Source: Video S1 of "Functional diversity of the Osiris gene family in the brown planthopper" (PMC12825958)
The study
The authors identify the Osiris genes of the rice pest Nilaparvata lugens, measure when and where they are expressed, and knock them down one at a time by injecting double-stranded RNA (RNAi), then look at development, feeding and reproduction.

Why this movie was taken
It belongs to the reproduction experiments. Newly emerged adult females (0-2 h after eclosion) were injected with dsRNA, mated 3 days later and left to lay eggs in rice leaf sheaths; the transition from egg to first-instar nymph was then observed on the plant. The text links the video to females injected with dsNlOsiris17 or dsNlOsiris24; which of the two is not stated, and no label in the frames confirms the treatment. Single colour view with no fluorescent marker: a green rice stem with a small pale insect beside it. No clock or scale bar is visible; frame interval and scale are not given.

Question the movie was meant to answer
How do the offspring of the injected females behave at the egg-to-nymph transition on the rice plant?

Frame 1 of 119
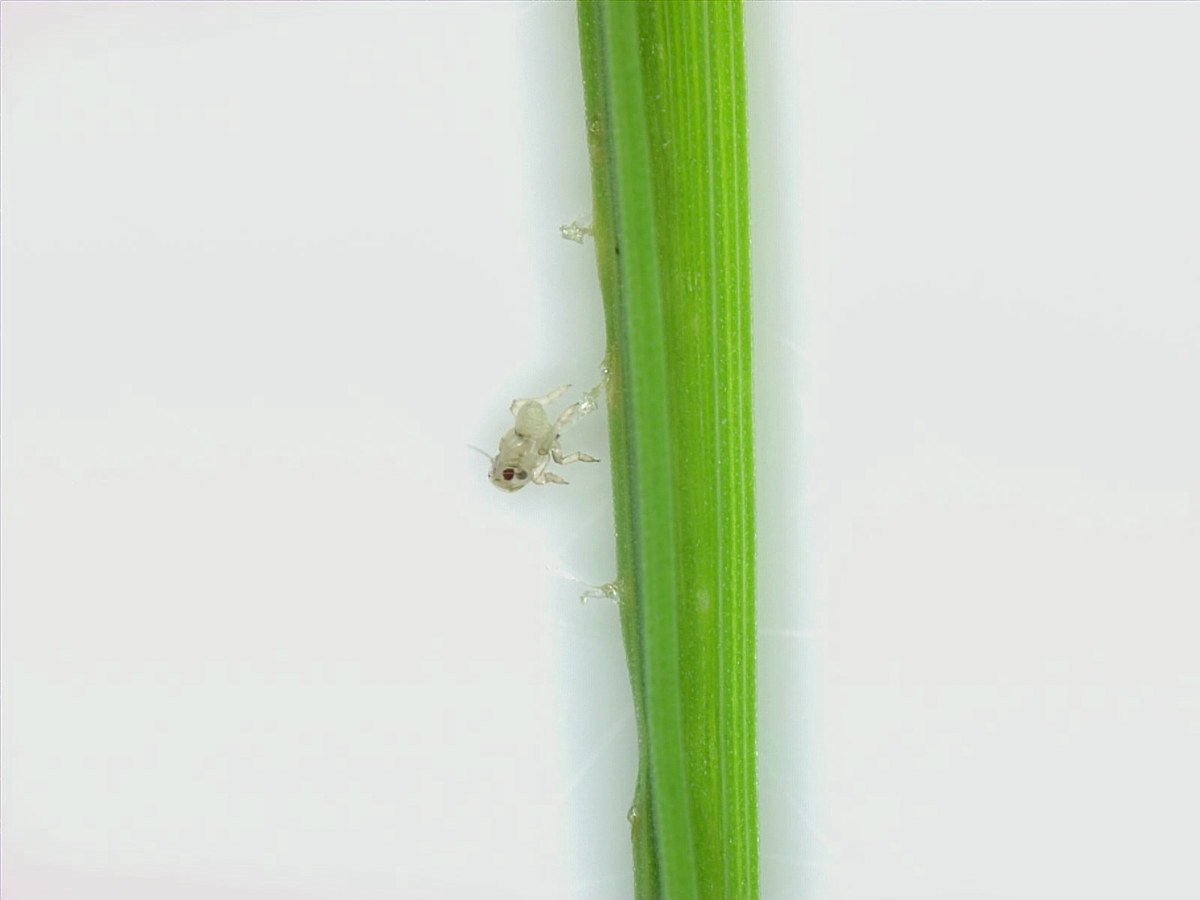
The brown planthopper lays its eggs inside rice leaf-sheath tissue, leaving only the egg caps near the surface. In planthoppers generally, the mature embryo pushes out through the cap wrapped in a thin embryonic cuticle, sheds that membrane at the exit, frees its legs and antennae, and walks off to feed. This requires a new cuticle that separates cleanly from the old one and muscles that can pull against it. In Drosophila, many Osiris genes are expressed in cells that are secreting cuticle, and loss of some of them damages it [PMC11151929]. The experiment probably asks whether dsRNA given to the mother carries over to her embryos and disturbs this step.

Here the nymph is already out of the plant and most of its body is free: head, a free antenna, pigmented eyes, spread legs and a segmented abdomen are all exposed. Its pale, translucent body suggests cuticle not yet tanned. It remains tethered to the sheath, however. A crumpled, clear strand is anchored at the plant edge, probably its embryonic cuticle, perhaps with eggshell. From it a faint film runs beside the nearer hind leg toward the underside of the body near the leg bases, and that leg's tip reaches or almost reaches the strand, so film, leg or both could hold the insect. Similar remnants above and below suggest that siblings hatched here earlier. One frame cannot tell normal last-moment release from failed shedding; whether the leg and film come free will help, though the treatment is unconfirmed.

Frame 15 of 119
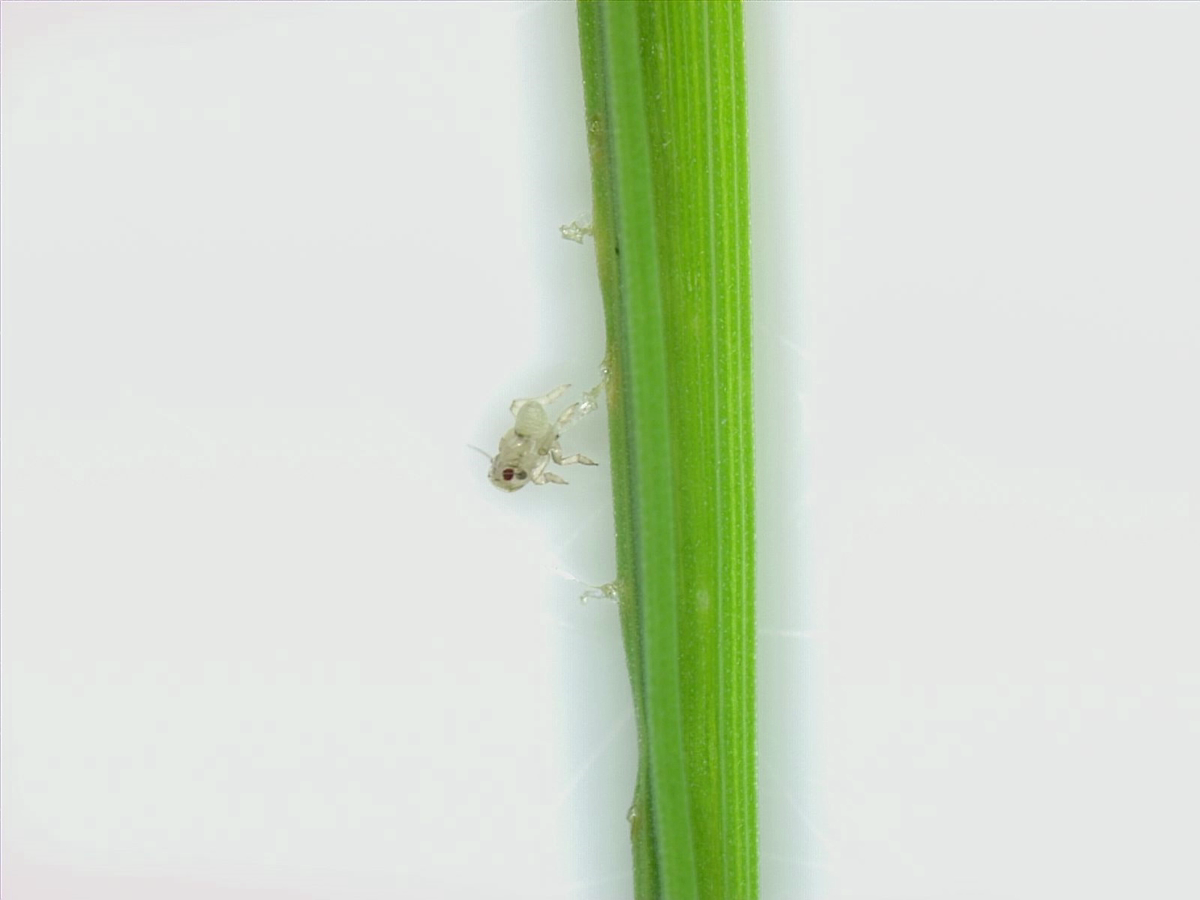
The nymph gives a first small sign of life but makes no progress toward release. It hangs motionless for most of the interval; then, within a single frame step near the end, one free leg on the plant side swings down as a whole, its tip dropping by about a twentieth of the body length. The head, abdomen, other legs and rice sheath stay almost still while it does so. A draught or a swing of the body would move more than one limb, so a twitch or relaxation of that leg's own muscles is the likelier cause. No leg reaches the plant, so the strand and its film seem to carry the insect's weight.

This makes death less likely but does not separate the other explanations. Newly emerged insects often pause while their soft cuticle stiffens enough for the legs to push against, and this nymph may be doing that. It could also be weak, or unable to pull free of a poorly separated embryonic cuticle. The nearer hind leg keeps its tip at the strand. Because the frame interval is unknown, the pause could be very brief. Coordinated kicking or abdominal flexing would show that more of the neuromuscular system works.

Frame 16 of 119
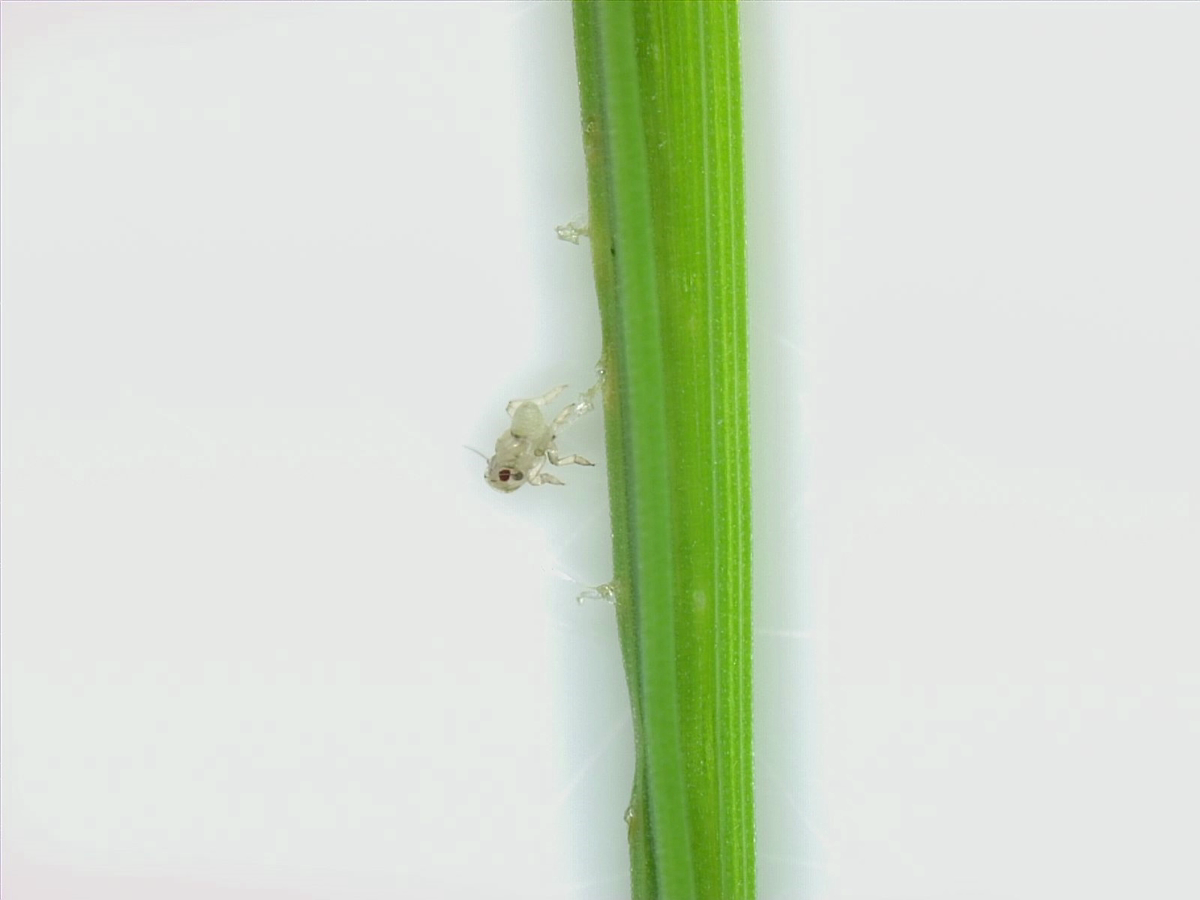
The nymph makes no visible progress toward release. It, its strand and the rice sheath shift sideways together by the same small amount, about a twenty-fifth of the body length, while faint marks on the background appear to stay put, so the plant probably moved rather than the insect pulling. The nearer hind leg keeps its tip at the crumpled strand, and the other legs, antenna and abdomen keep their angles relative to the body.

If the plant did move, the shift is a weak mechanical test: the nymph follows its anchor without obvious swinging or slipping, so the attachment probably remains firm at both the body and the plant. It shows no visible reflex to the disturbance, such as leg flexion or grasping, but over a single frame step of unknown length, and with so slight a shift, that is not evidence of paralysis. A resting nymph and one trapped by poorly separated embryonic cuticle remain equally possible.

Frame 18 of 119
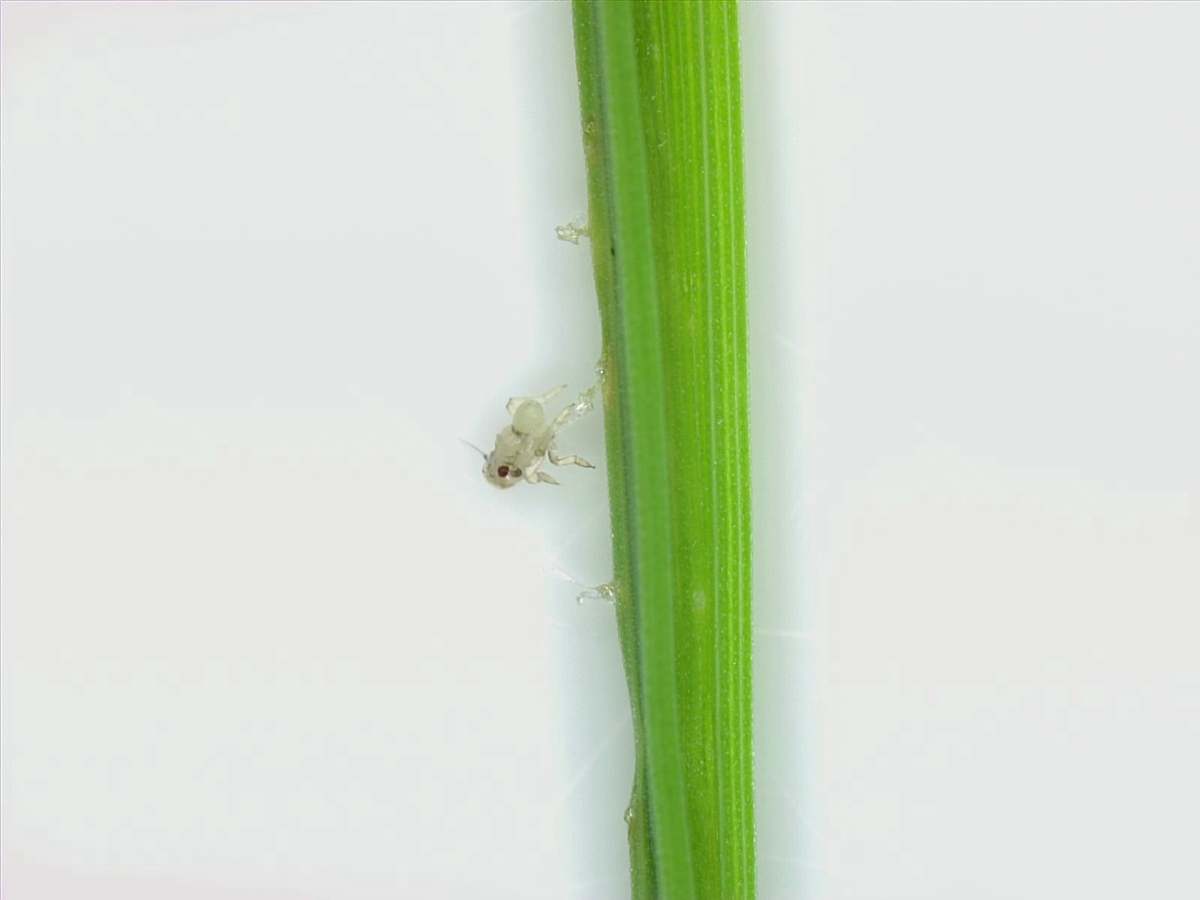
The nymph now moves its whole forebody under its own power, and it does so while the rice sheath and the hatching strand stay still. Its head lifts and tips, carrying the eyes and antenna away from their earlier position, all within the last frame step. The two plant-side free legs shift differently from each other: one tip dips slightly while the one nearer the head draws inward. A passive swing from the tether would carry these parts together, so muscle contraction in the body and legs is the better explanation, though an air current could contribute.

This makes death unlikely and suggests at least part of the neuromuscular system works. The segment lines on the abdomen fade in the same frame as the movement while the sheath stays sharp, so blur of the moving body is the simplest reason, though posture or body pressure could add to it. The nearer hind leg keeps its tip at the strand, and neither the strand nor the film visibly yields, so the effort, if aimed at release, has not yet freed the attachment. Whether the cuticle separated poorly remains open.

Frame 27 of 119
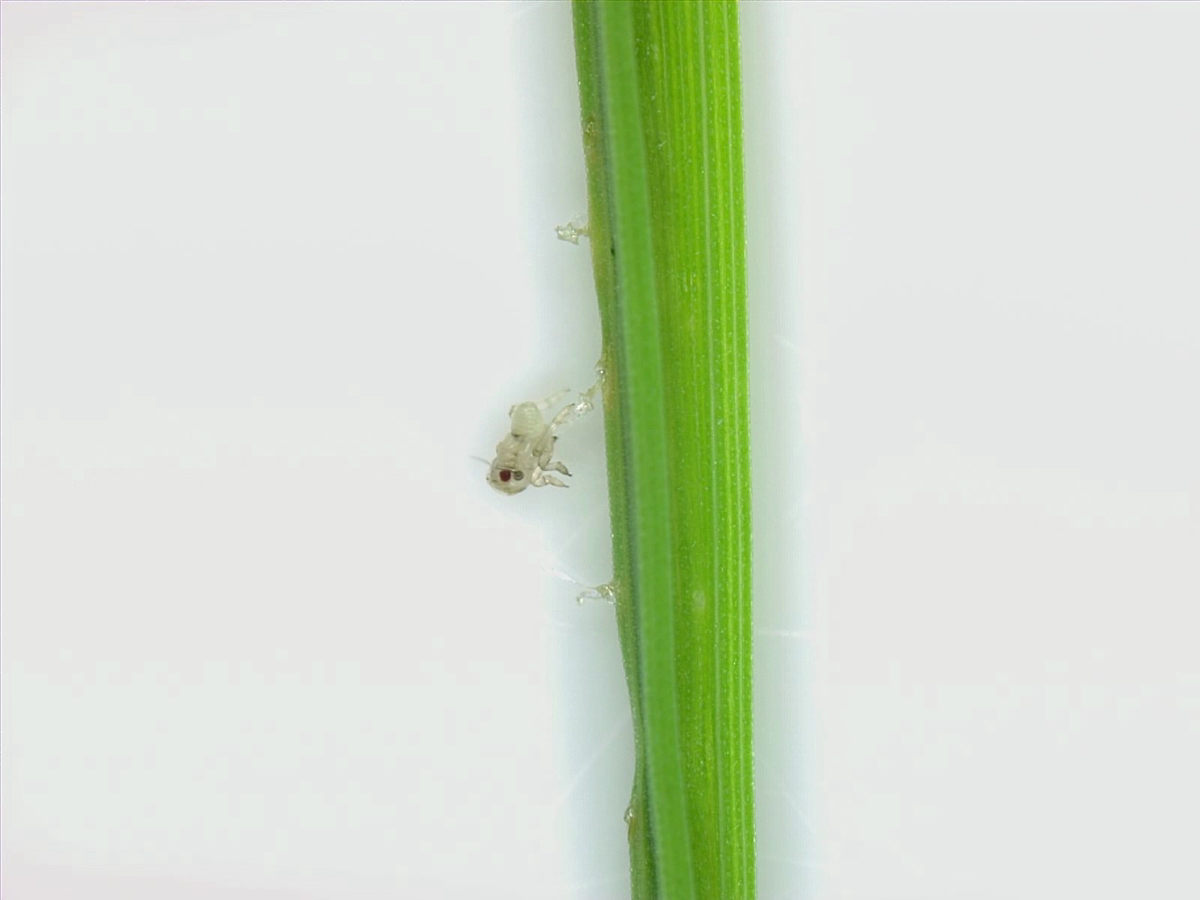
The nymph makes its first clear coordinated movement, but the tether does not yield. The head completes its lift and the longer plant-side leg reaches a little farther toward the sheath; after a short pause the burst begins. The hind leg behind the abdomen blurs first as it lifts and swings back, then the head and body drop, then the plant-side leg folds in toward the thorax, all within about five frames. By the end the antenna has swung across the head toward the eye and the body axis is steeper. Several limbs moving in turn, each at its own joints, while the sheath stays still points to muscle contraction, which strengthens the case that the nymph is alive and its motor circuits and leg muscles work.

The nearer hind leg keeps its tip at the strand through all this, so the body moves about a point that holds still there; the leg may be caught in the film or simply gripping it. The burst may be a struggle for release or a search for a foothold; no leg has gripped the plant. Outright paralysis now looks unlikely, leaving incomplete shedding, weakness or ordinary slow release. The abdominal segment lines are clear again, so their earlier fading was probably posture or blur, not lasting swelling.

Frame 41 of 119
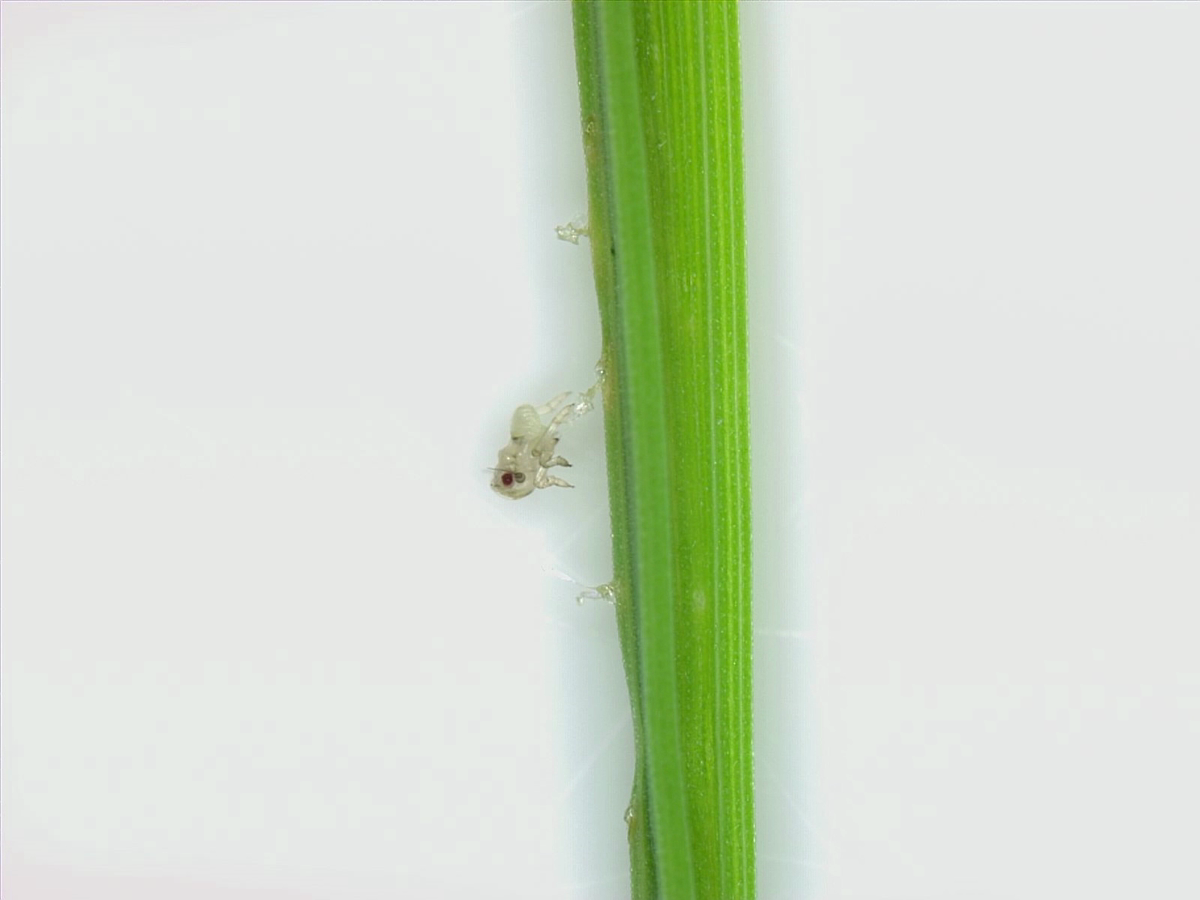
The nymph shifts posture and stretches out from its tether but does not come free. Its head sinks gradually, mostly in small steps early on and then more slowly, by only a few hundredths of its body length in all, and its body rolls, so the antenna now lies more squarely across the long axis and over the eye. The abdomen looks longer and more in line with the thorax, and the nearer hind leg looks straighter. A slow sinking after a burst fits muscles relaxing under gravity, with small contractions probably adding the steps, although the roll alone could make the abdomen and leg look longer.

The tip of that leg still stays at the clear strand, which neither slides nor visibly lengthens, so the hold resists whatever load the new posture adds. The other legs keep their bent shapes and none reaches the sheath, leaving the nymph without a foothold to pull against. This fits a living insect held by unshed embryonic cuticle, but a pause during ordinary release remains possible, and nothing here ties it to Osiris knockdown.

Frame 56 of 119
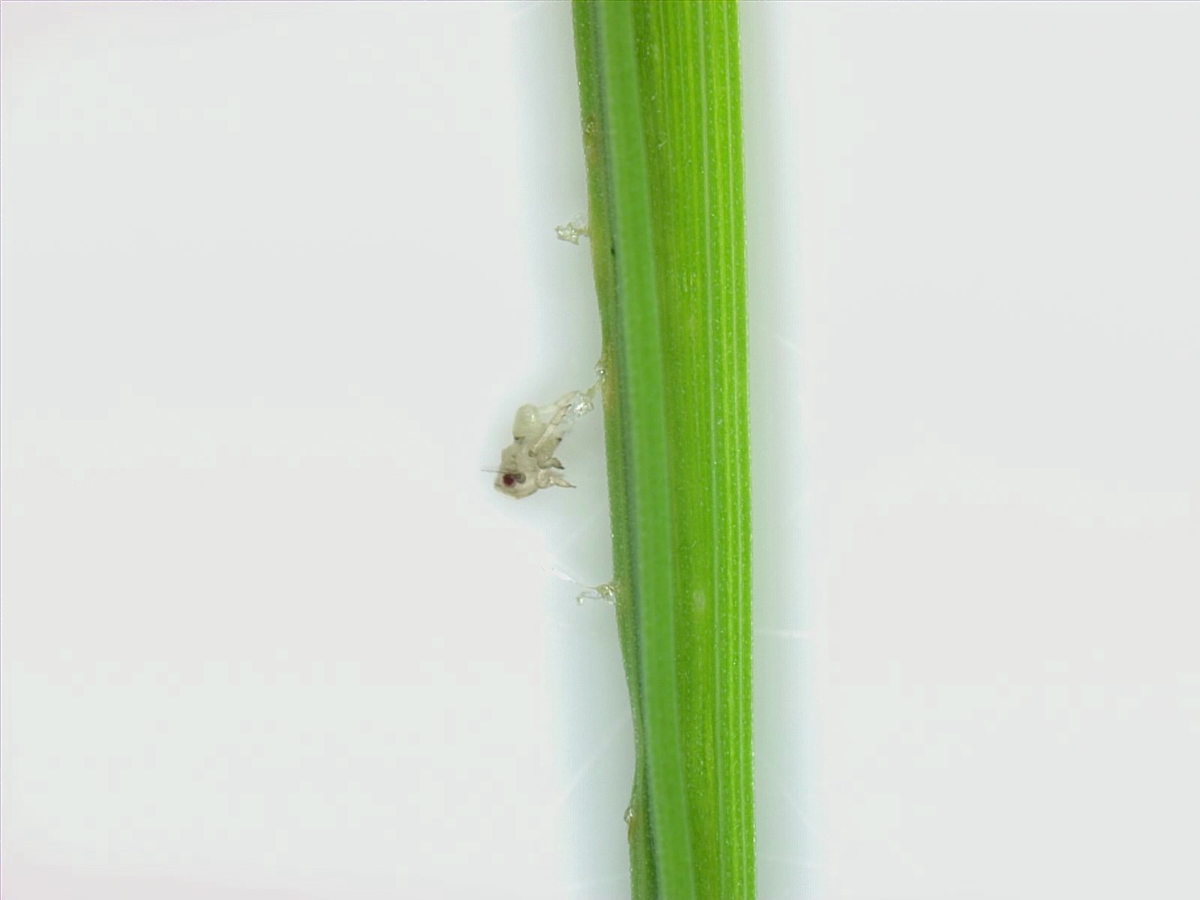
The nymph goes through another bout of effort, and its two rear legs do opposite things. Early in the interval its body rolls, the head tips slightly toward the sheath and one front-side leg draws in. The pale leg behind the abdomen, whose tip stood clear of the strand before, extends until it reaches or nearly reaches it. The nearer hind leg, whose tip had stayed at the strand through every earlier movement, now draws that tip back by a few hundredths of the body length, leaving a visible gap and faint translucent folds beside it. The insect then mostly holds this pose. Leg-muscle contraction while the sheath stays still probably explains both, perhaps one leg pushing or groping at the remnant as the other lets go or slips out of it, although a roll toward the viewer could exaggerate the reach.

The strand itself does not slide, stretch or tear, so a leg tip that moves away from it is no longer fastened there. Yet the nymph still hangs, so the film running from the strand toward the leg bases is the better candidate for the tether. One leg coming loose would be partial progress, if it was ever caught. The abdominal lines fade again, as they did reversibly before, so posture remains the likely cause.

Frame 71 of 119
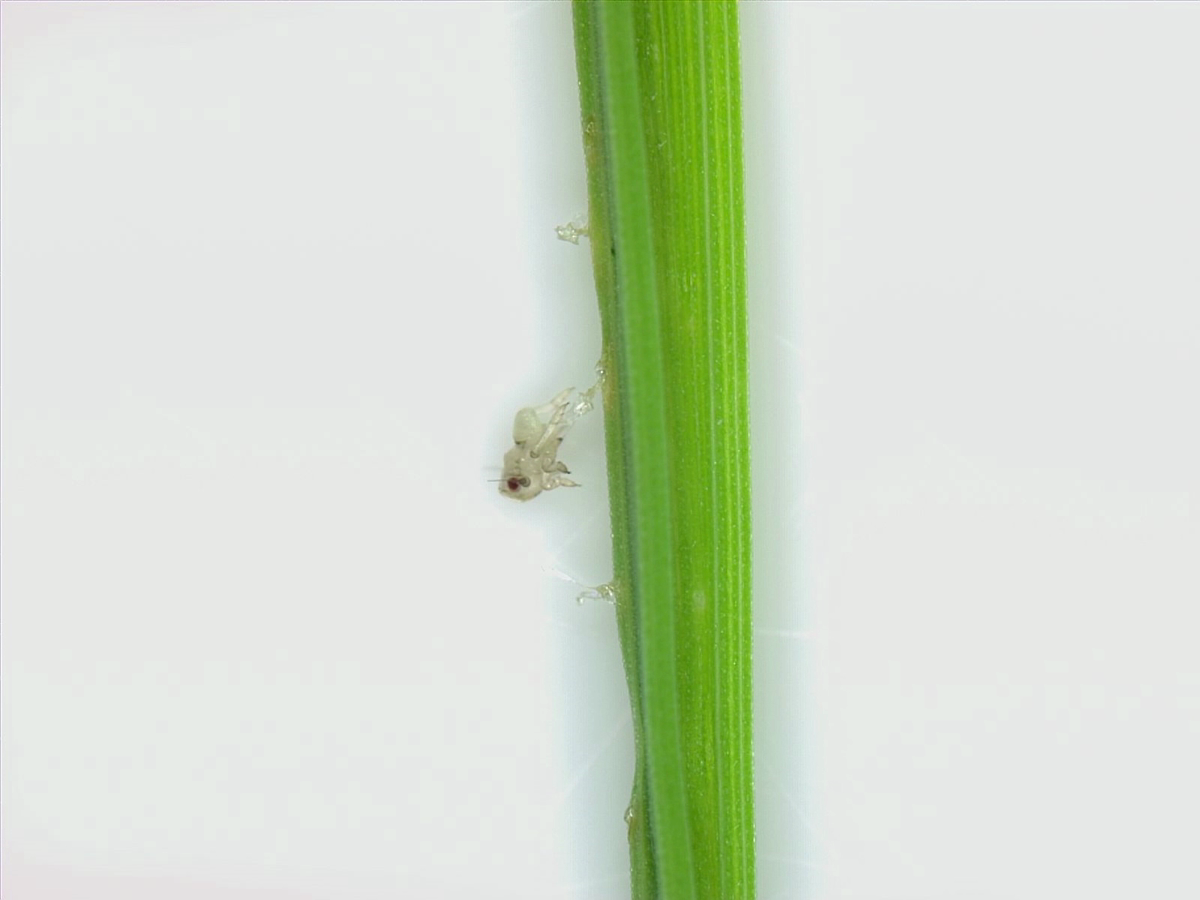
The nymph takes back the rear leg it had extended toward its hatching remnant, and its body swings down a little, yet it stays suspended. Within the first few frames the leg behind the abdomen draws back with its tip clear of the strand, and the nearer hind leg's dark tip shifts slightly farther away. Over the same frames the body turns by about four to five degrees, the head moving down and toward the sheath. The turning centres near the film between body and strand rather than on the body itself, so much of the motion looks like an insect settling on its tether, perhaps as the bracing effort relaxes; the legs also change their own angles, which points to muscle. It then hangs still.

Both long rear legs are now clear of the strand, so neither is the tether. The weight is probably carried by the faint, translucent film, most likely embryonic cuticle, that runs from the strand toward the underside near the leg bases, where it may hold another leg or the body wall; the view does not resolve which. With these legs apparently free, any shedding failure looks local, but the nymph still has no foothold and slow normal release remains possible.

